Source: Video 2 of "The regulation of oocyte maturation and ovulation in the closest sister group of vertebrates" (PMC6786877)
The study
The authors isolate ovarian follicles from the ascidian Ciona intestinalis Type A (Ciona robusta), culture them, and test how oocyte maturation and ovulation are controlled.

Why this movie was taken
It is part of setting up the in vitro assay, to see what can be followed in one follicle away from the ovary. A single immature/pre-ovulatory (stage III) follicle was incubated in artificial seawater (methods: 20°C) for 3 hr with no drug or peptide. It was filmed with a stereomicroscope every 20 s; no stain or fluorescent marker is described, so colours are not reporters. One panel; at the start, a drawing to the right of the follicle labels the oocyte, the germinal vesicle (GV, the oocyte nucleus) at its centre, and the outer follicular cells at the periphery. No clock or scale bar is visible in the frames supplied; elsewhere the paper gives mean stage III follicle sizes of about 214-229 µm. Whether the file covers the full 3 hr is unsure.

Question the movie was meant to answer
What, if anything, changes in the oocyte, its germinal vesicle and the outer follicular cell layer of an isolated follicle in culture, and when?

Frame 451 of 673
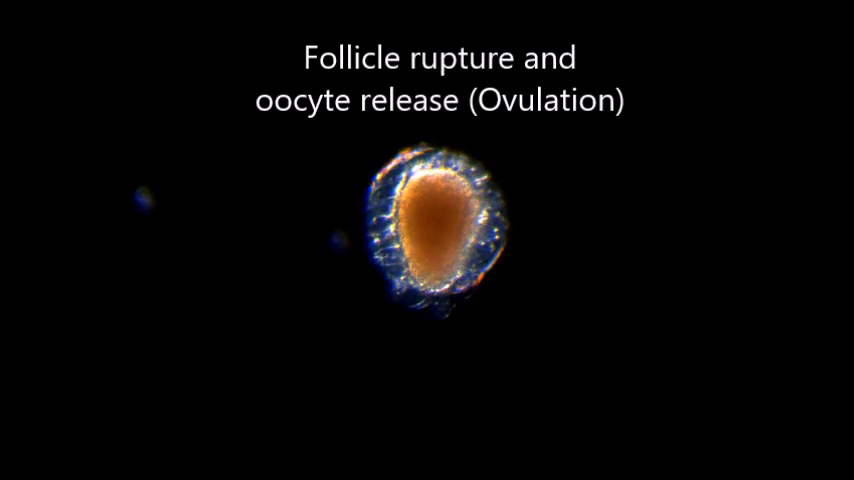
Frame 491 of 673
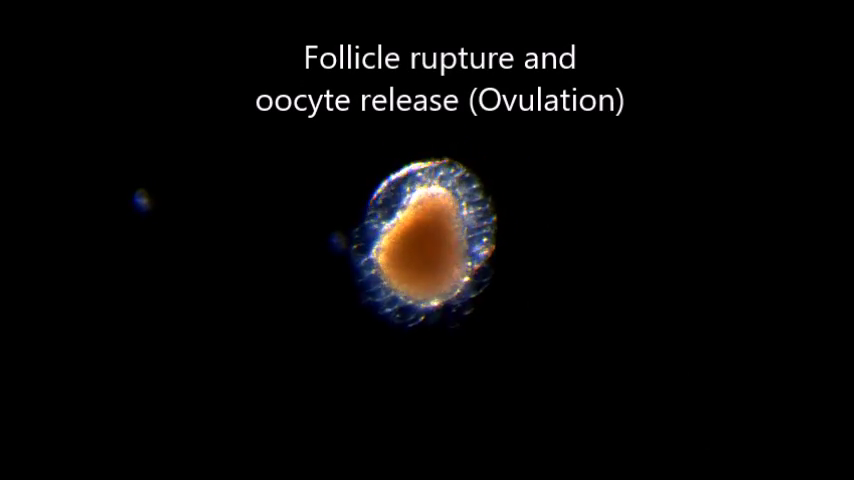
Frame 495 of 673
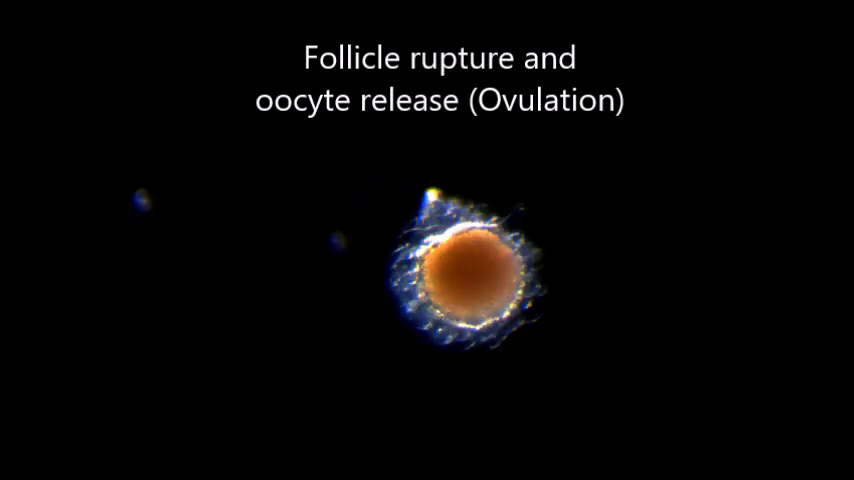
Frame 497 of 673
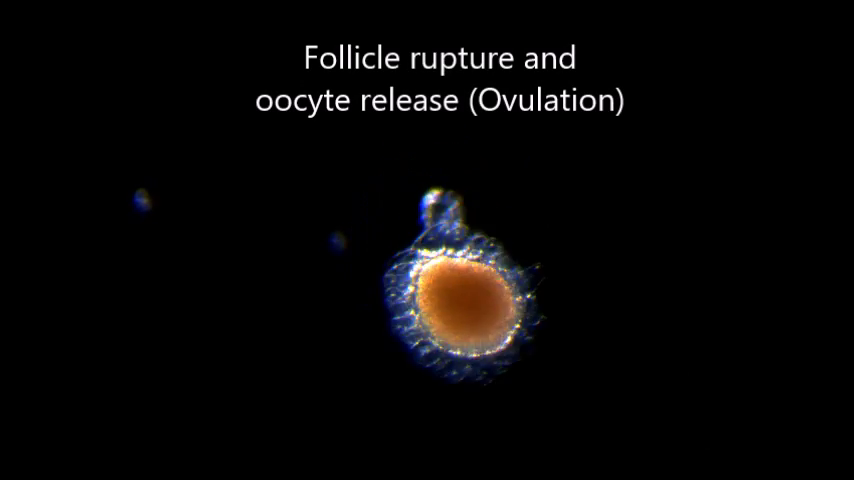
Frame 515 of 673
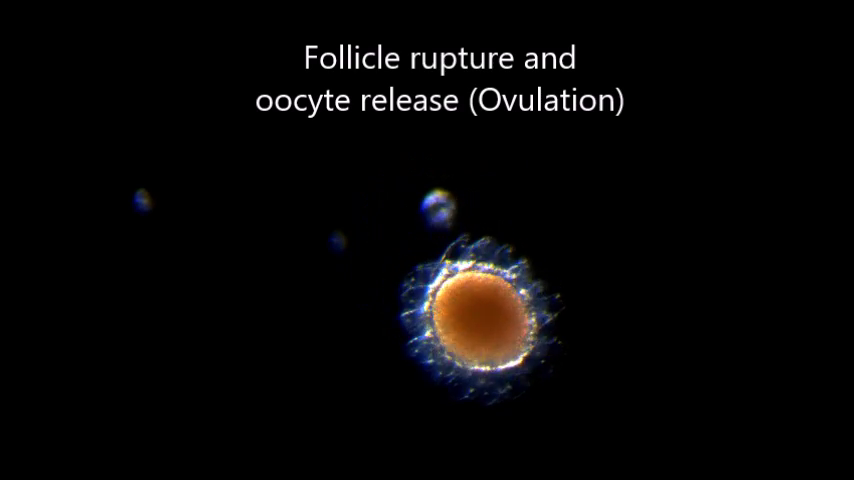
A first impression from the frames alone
Slow squeeze followed by sudden snap-out: the egg is expelled in about 80 s after some 25 min of slow deformation. Seen: after the first cells emerge (about 415), the egg deforms slowly to a barrel (460-479), then to a pear with most of its bulk outside the constriction (491). By 495 it is nearly round and outside, with the outer layer reduced to a knot. The notes also record a brief backward and sideways jump midway, while loose particles stayed still. Inference: this looks like a mechanical instability. A tensioned collar resists until the egg's widest part passes it, then the same tension drives the egg out. The trigger for final release could then be geometry, with no new biochemical signal. The backward jump suggests stored strain released when the collar slipped or tore. The frame interval limits how well this can be resolved.

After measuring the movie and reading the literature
Sea squirt egg leaves slowly, then pops out
In the one sea squirt follicle filmed fast enough, the egg deformed for about 25 minutes while the outer cell layer peeled back, and came free within about two minutes once more than half of it was outside, a slow-then-fast pattern already measured in fly follicles; what sets the speed-up is untested.

The limit comes first: only one of the four ovulations in these movies was filmed fast enough to show how the egg leaves, and the mechanism cannot be tested without cutting or drugging the outer cell layer.

In that follicle the observation holds. Cells first emerge near frame 415. For 25 min the egg stretches, from an axis ratio of 1.14 to 1.65, then shortens to 1.35. Measured against a fixed particle, its centre moves 0.1-3.2 px per 40 s over 457-491, then 27, 50 and 30 px in three steps. The outer layer ends as a small ball. The stage did not move.

The interpretation is partly supported. I marked the rim of the outer layer by hand. The share of the egg outside was 34% at frame 483, 52% at 487, 61% at 491 and 93% at 493. The fast step thus follows passage of the widest part, as expected for a stretched cap slipping off a ball.

Several measurements go against the reader's picture. The opening widens throughout, so it is no tight collar. Movement begins to rise at 481-483, before the girth has clearly crossed, and the snap comes 80-160 s or more after crossing. The egg looks round at 493 but is oval again at 497, so its quick rounding is partly a matter of view. In the two other isolated follicles that ovulated, the freed egg stayed oval at first, with ratios of 1.31 and 1.28. The backward jump is real, but the free egg later moved as far while debris stayed still, so rolling or a current is the more likely cause.

Slow deformation before release appears in all three other movies. The two follicles that did not ovulate showed no release. None of the three can show the speed-up.

The source paper shows the shape sequence, draws the layer sliding back and says it shrank. It explains rupture by collagen digestion, supported by an inhibitor and zymography. I found no release kinetics. The nearest result is in flies, where the follicle layer takes about 10 min over the first half of the egg and four over the rest. What is left as new is the same order in one sea squirt follicle, with the rim position noted. Passive tension with geometry, late contraction and final digestion all remain possible. Faster filming of several follicles, with cuts or myosin inhibition, would separate them.

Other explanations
1. Late active contraction of the outer layer. For: the layer shrinks to a ball; contraction drives a phase of mouse ovulation. Against: no direct evidence in the movie. Untested. About 30%; it may act together with geometry.
2. Continuing collagen digestion, with a final tear, times the exit. For: collagenase activity in the outer layer of ovulating and shed layers; an MMP-2/9 inhibitor lowers ovulation. Against as sole cause: a merely weakened layer need not shrink to a ball. These assays show digestion is needed for ovulation, not what times the last step. About 20%.
3. Stage or fluid disturbance at 491-497. Stage shift excluded by the particles. Rolling or a current is about 65% likely for the 493 jump, since the free egg later moves up to 27 px per 40 s; below 10% for the release, which includes collapse of the layer.
4. Spliced or dropped frames: intermediate stages appear in successive frames. Below 5%.
5. Change of view at 493: likely contributes to the round outline, because AR rises again to 1.17.

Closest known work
PMC4608792 (Drosophila follicle rupture assay; passages read) is nearest: the follicle-cell layer is squeezed toward one end of the egg, with a very slow initial speed, about 10 min for the posterior half and four for the rest; 13.1 +/- 5.0 min in all. Same: layer peels off, slow first half, fast second half. Different: insect, octopamine-induced. Left as new: the same order in one Ciona follicle, with the rim position at the speed-up.
PMC11567896 (mouse, passages read): egg fastest in the last 10-20 min; pressure and muscle contraction, fluid-filled follicle.
PMC12744267 (mouse, passages read): follicle wall contracts after rupture.
PMC7755606 (review, passages read): follicle-wall contraction in frogs and trout.
PMC8149874 (Ciona cionin, passages read): same assay, MMP model, no kinetics found.
PMC8936170, PMC6801927, PMC4335033: search result only, not opened.

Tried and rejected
Full rounding of the egg within 40 s: dropped, AR returns to 1.17 and the other 2 isolated ovulated follicles stay oval. Narrow collar: rejected, the rim chord widens. Sharp trigger at girth passage: not supported, early rise at 481-483 and 80-160 s delay. Recoil at 493: not supported, similar passive moves later; a free body this small has no useful inertia (inference). Stage shift at 491-497: rejected. Splice: no sign. Timing the snap in Videos 1, 3, 4: not possible at 5 min per frame.

